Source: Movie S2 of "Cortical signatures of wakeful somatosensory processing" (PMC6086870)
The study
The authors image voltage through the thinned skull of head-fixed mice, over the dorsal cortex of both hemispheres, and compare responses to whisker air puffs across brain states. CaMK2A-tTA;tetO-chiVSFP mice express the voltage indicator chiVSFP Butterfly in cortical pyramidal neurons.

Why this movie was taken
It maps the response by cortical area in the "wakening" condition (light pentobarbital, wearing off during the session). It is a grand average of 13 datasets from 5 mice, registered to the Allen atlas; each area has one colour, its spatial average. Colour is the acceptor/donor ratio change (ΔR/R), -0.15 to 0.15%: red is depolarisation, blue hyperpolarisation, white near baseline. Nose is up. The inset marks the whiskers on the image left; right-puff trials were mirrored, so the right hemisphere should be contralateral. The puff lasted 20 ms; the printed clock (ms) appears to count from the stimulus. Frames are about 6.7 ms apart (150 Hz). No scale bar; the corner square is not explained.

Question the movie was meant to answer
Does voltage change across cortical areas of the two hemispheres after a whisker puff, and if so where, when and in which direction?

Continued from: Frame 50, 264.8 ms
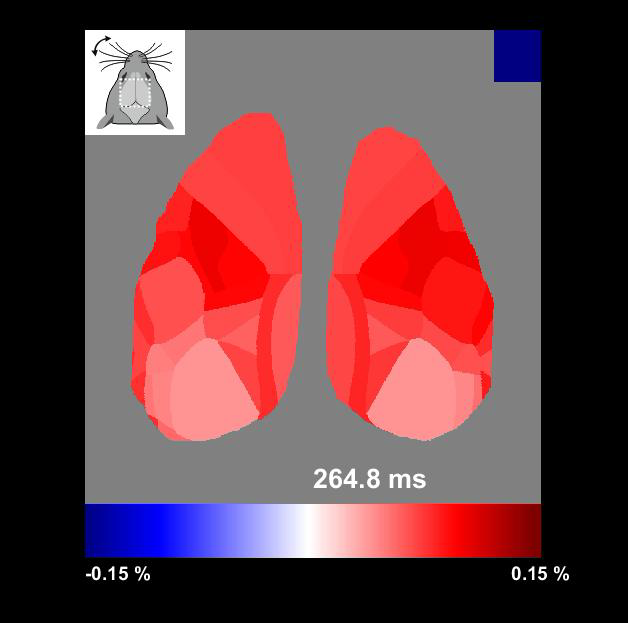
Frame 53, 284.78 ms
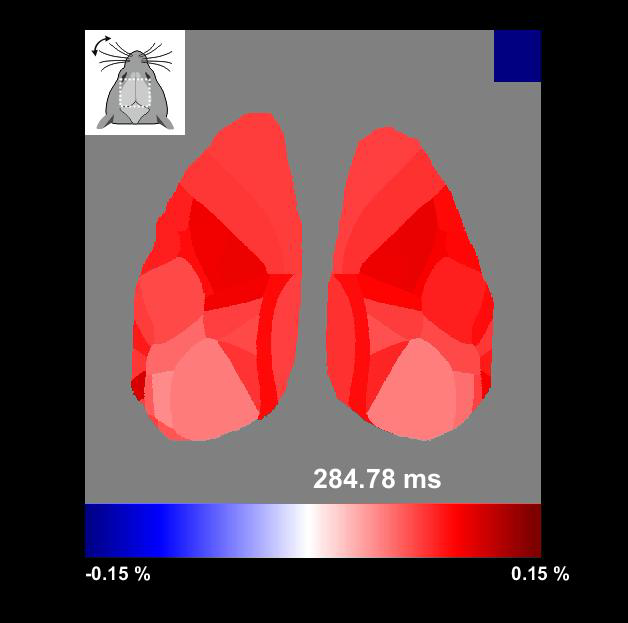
The late depolarised state persists and is shifting gradually toward midline and posterior cortex in both hemispheres, with no renewed whisker response. The probable lateral retrosplenial strips rise steadily from just over 50% to above 60% of full scale, overtaking the contralateral barrel cortex, which eases to about 55%. Medial retrosplenial and visual cortex also rise, visual from just over 25% to about a third.

Upper-limb areas stay near 65-70% and hindlimb areas catch up, while ipsilateral barrel cortex holds near 45%. Primary motor cortex gains a few percent as secondary motor cortex stays almost level; the contralateral face zone ahead of the barrel field falls slightly.

This pattern favours continuing arousal- or movement-related input over sensory drive from the puff. Retrosplenial cortex often follows arousal and locomotion in other mouse studies, but behaviour is not shown. A slow corticothalamic rhythm or residual blood-flow signal could also contribute. The small posterolateral edge zones fluctuate unevenly between hemispheres, so I would not read them as an auditory response.

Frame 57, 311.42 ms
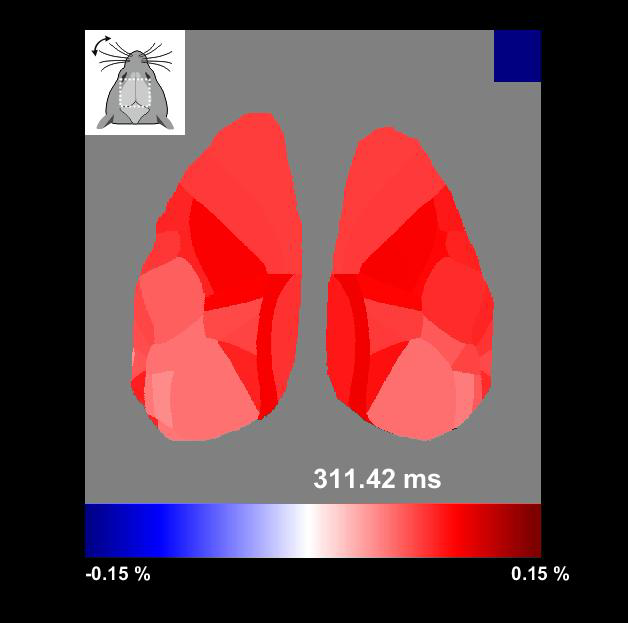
The late depolarisation is slowly withdrawing from whisker, face and upper-limb cortex while the retrosplenial and visual cortex hold or gain, so its balance keeps moving toward the midline. Ipsilateral barrel cortex slips from near 45% to about 40% of full scale and its contralateral counterpart from about 55% to just over 50%. The face zones ahead of them decline too, and the upper-limb areas, long the most depolarised, ease to about 65%. The contralateral probable retrosplenial strips climb until about 305 ms, then level off; the ipsilateral ones rise less. Visual cortex gains only a few percent.

Motor cortex stays near 45-50%, its primary and secondary parts now almost equal, so frontal drive persists as somatosensory drive fades. Waning touch or movement feedback on top of continuing arousal could explain this, though behaviour is not shown. A residual vessel-related or displacement signal remains possible, and opposite regional trends do not exclude it, because in the pixel-resolved companion movie it is strongest near the midline rather than uniform.

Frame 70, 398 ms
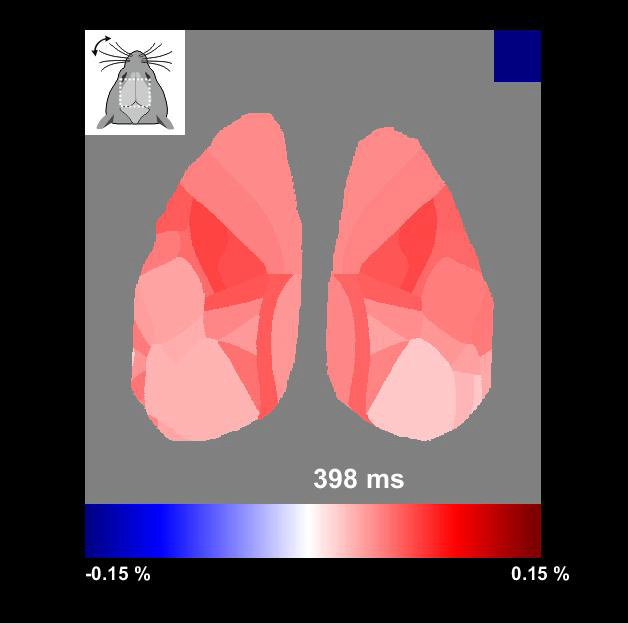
The late depolarisation is now withdrawing from all areas of both hemispheres, and the midline shift I described at 311 ms has reversed. Visual cortex gives way early: contralaterally it falls from about 35% to just over 10% of full scale, ipsilaterally to under 20%. The probable lateral retrosplenial strips stay near 60% until about 338 ms, then drop quickly to near 40%. Upper-limb areas decline late and stay most depolarised, near 45%, while motor cortex sinks to about 30%.

Contralateral barrel cortex eases from just over 50% to about 30% and its ipsilateral counterpart from about 40% to 20%, so the whisker lead survives and no second hyperpolarisation appears. This slower, positive decay suggests fading recurrent corticothalamic, arousal or movement-related input rather than the abrupt inhibition that probably followed the first peak, although behaviour is not shown. The vessel-shaped signal in the companion movie weakens over the same interval, so movement settling or a vascular component could share in this fall, and common-mode drift is harder to exclude now that all areas decline together.

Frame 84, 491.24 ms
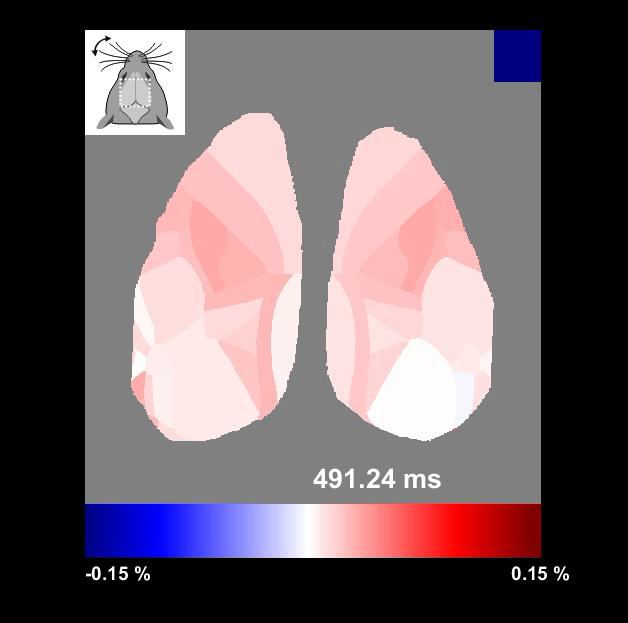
The late depolarisation is ending and the cortex approaches its pre-puff level, quickly until about 445 ms and then more slowly and unevenly. Contralateral visual cortex reaches baseline first, near 458 ms, while its ipsilateral counterpart stays about 5% of full scale positive. Upper-limb areas fall from about 45% to 20% and remain the most depolarised, and the probable lateral retrosplenial strips drop from near 40% to about 15%.

Contralateral barrel cortex goes from about 30% to 5%, its ipsilateral counterpart from 20% to about 7%, so the whisker lead that survived at 398 ms is gone. Primary motor cortex again exceeds secondary motor cortex, roughly 13% against 8%.

Recurrent corticothalamic activity and any arousal or movement input are probably fading, leaving a weak limb-motor residue rather than a trace of the puff. No second inhibitory undershoot appears: the slightly negative zone beside contralateral visual cortex is within the resting floor. Drift or the still-fading vessel-shaped signal could bias these small values.

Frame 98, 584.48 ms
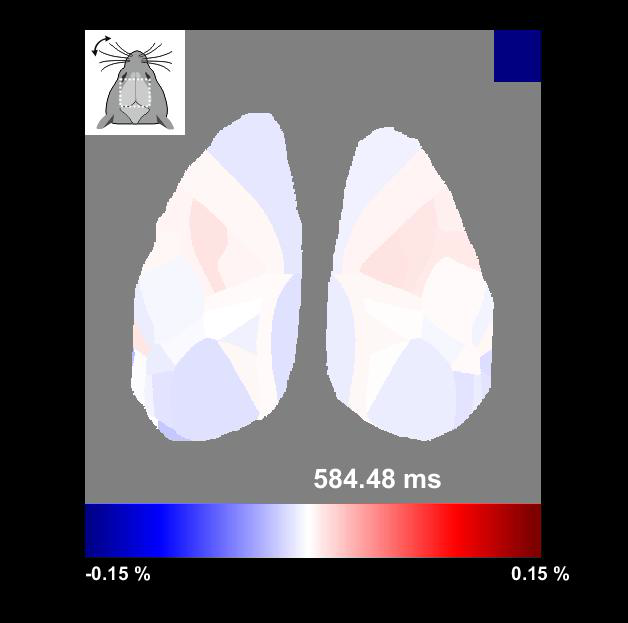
The cortex has essentially returned to its pre-puff level, leaving only a trace of the late depolarisation in limb and primary motor cortex. The decline stays slow and uneven until about 551 ms, then steepens across both hemispheres. Upper-limb areas fall from just over 20% of full scale to about 5%, and primary motor cortex to a few percent. Secondary motor, visual and medial retrosplenial areas cross to about 5-10% negative, while both barrel areas end within a few percent of baseline.

The late step is similar in size across areas, so a shared process probably dominates: a global fall in excitatory or arousal-related drive, or residual pulse, blood-flow or baseline drift. These negative values barely exceed the resting floor and lack a whisker focus, unlike the first undershoot, so they are weak evidence for renewed inhibition. Ipsilateral visual cortex is now more negative than contralateral, so the small visual asymmetry I noted at 491 ms was probably fluctuation rather than lateralised processing.

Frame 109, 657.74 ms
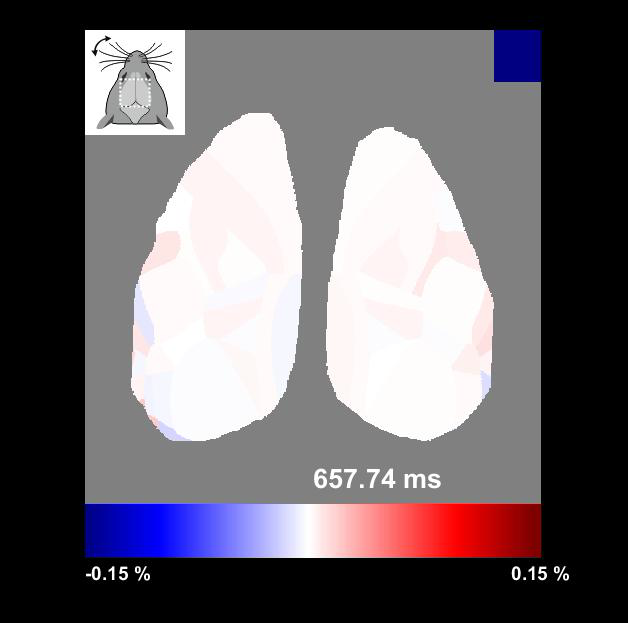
The cortex has settled at its pre-puff level in both hemispheres, with no whisker-related pattern left. The shallow negativity of visual, medial retrosplenial and secondary motor areas deepens slightly until about 598 ms, to around 10% of full scale in ipsilateral visual cortex, then lifts gradually. Contralateral visual cortex reaches baseline near 644 ms and its ipsilateral counterpart by 658 ms, while secondary motor cortex ends marginally positive. The limb residue fades to a few percent, and both barrel areas lie at baseline.

This brief, broad dip stayed close to the resting floor and had no whisker focus, so spontaneous fluctuation in shared cortical drive, or residual pulse or blood-flow signal, explains it better than renewed puff-evoked inhibition. Its reversal also makes a lasting fall in arousal-related drive, which I considered at 584 ms, less likely. The scattered offsets in small lateral zones are probably noise. Averaged voltage therefore shows recovery by about 650 ms, although individual trials could still differ.

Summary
Pyramidal cells of the dorsal cortex report pooled, probably mainly subthreshold voltage through chiVSFP. From other work, whisker input crosses in the brainstem and reaches barrel cortex through the thalamus. Here the contralateral barrel cortex was at baseline at 18 ms, depolarised by 25 ms, surged at 32 ms and reached the scale limit at 38 ms. Probable secondary somatosensory cortex rose with it; other somatosensory areas followed, then motor and ipsilateral cortex more weakly. The ipsilateral side was still rising at 45 ms as the contralateral focus decayed. By 65-72 ms both hemispheres were hyperpolarised, most deeply in whisker, face and motor cortex, with the barrel trough near 85 ms. Feedback inhibition and lost recurrent or thalamic drive probably combined. Recovery began in medial and posterior cortex, and lateral and frontal areas lagged. A slower, nearly bilateral positive signal built from about 105-130 ms, was broad from 210 to 340 ms, and faded to baseline by about 650 ms. Thalamic rebound, recurrent activity, arousal or movement could have sustained it, but a vessel-shaped signal in the pixel-resolved companion movie appears from about 78 ms and fades with it, so the late phase is not purely voltage.

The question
Yes: the signal changes across both hemispheres, in three phases. Depolarisation starts in contralateral barrel cortex (25-38 ms) and spreads to ipsilateral cortex (32-45 ms). Widespread hyperpolarisation follows (65-105 ms), strongest in whisker, face and motor areas. A late, broad depolarisation (about 130-490 ms) is largest in limb, face and retrosplenial cortex, with a moderate contralateral whisker lead. The near-baseline frames at -61.54 and 657.74 ms frame these changes.

The movie answers where, when and in which direction clearly for the first phase and the onset of the second. It answers only partly for exact onset order and peak size, because frames are 6.7 ms apart and the scale saturates, and for the late phase, because vessels show through. It shows no trial variability or statistics, and cannot establish mechanism. In the companion movie of fully awake mice the contralateral barrel cortex stays positive through the time of this trough, so the deep undershoot depends on brain state.

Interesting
1. Ipsilateral barrel cortex hyperpolarises as a whisker-face focus (78-98 ms), although its depolarisation had none. Callosal recruitment of interneurons, or shared thalamic withdrawal, could explain this. I am fairly confident of the pattern, not of the cause. Silencing contralateral barrel cortex or callosal axons, with intracellular recordings, would test it.

2. Probable lateral retrosplenial cortex rebounds first, turning slightly positive by 98 ms while whisker and motor cortex remain strongly hyperpolarised. This could reflect weaker inhibition or separate thalamic or arousal input; in other work retrosplenial activity changes with task context about 60 ms after a whisker stimulus (PMC13313688). Confidence is only low to moderate: both hemispheres agree, but the area identity is inferred and a midline vessel becomes visible at the same time. Thalamic recordings and silencing, with pupil tracking and a voltage-insensitive fluorophore, could separate these.

3. The late depolarisation is strongest in upper- and lower-limb cortex (about 65-70% of scale at 285 ms), not in whisker cortex. In other voltage imaging, running depolarises limb cortex and hyperpolarises barrel cortex (PMC5883328), and sounds can trigger body movements within 50 ms (PMC9905016), so puff-triggered movement or arousal could drive it. This is a guess, and brain displacement or residual vascular signal is possible. Sorting trials by filmed limb movement and pentobarbital depth, with voltage-insensitive fluorophore controls, would test it.

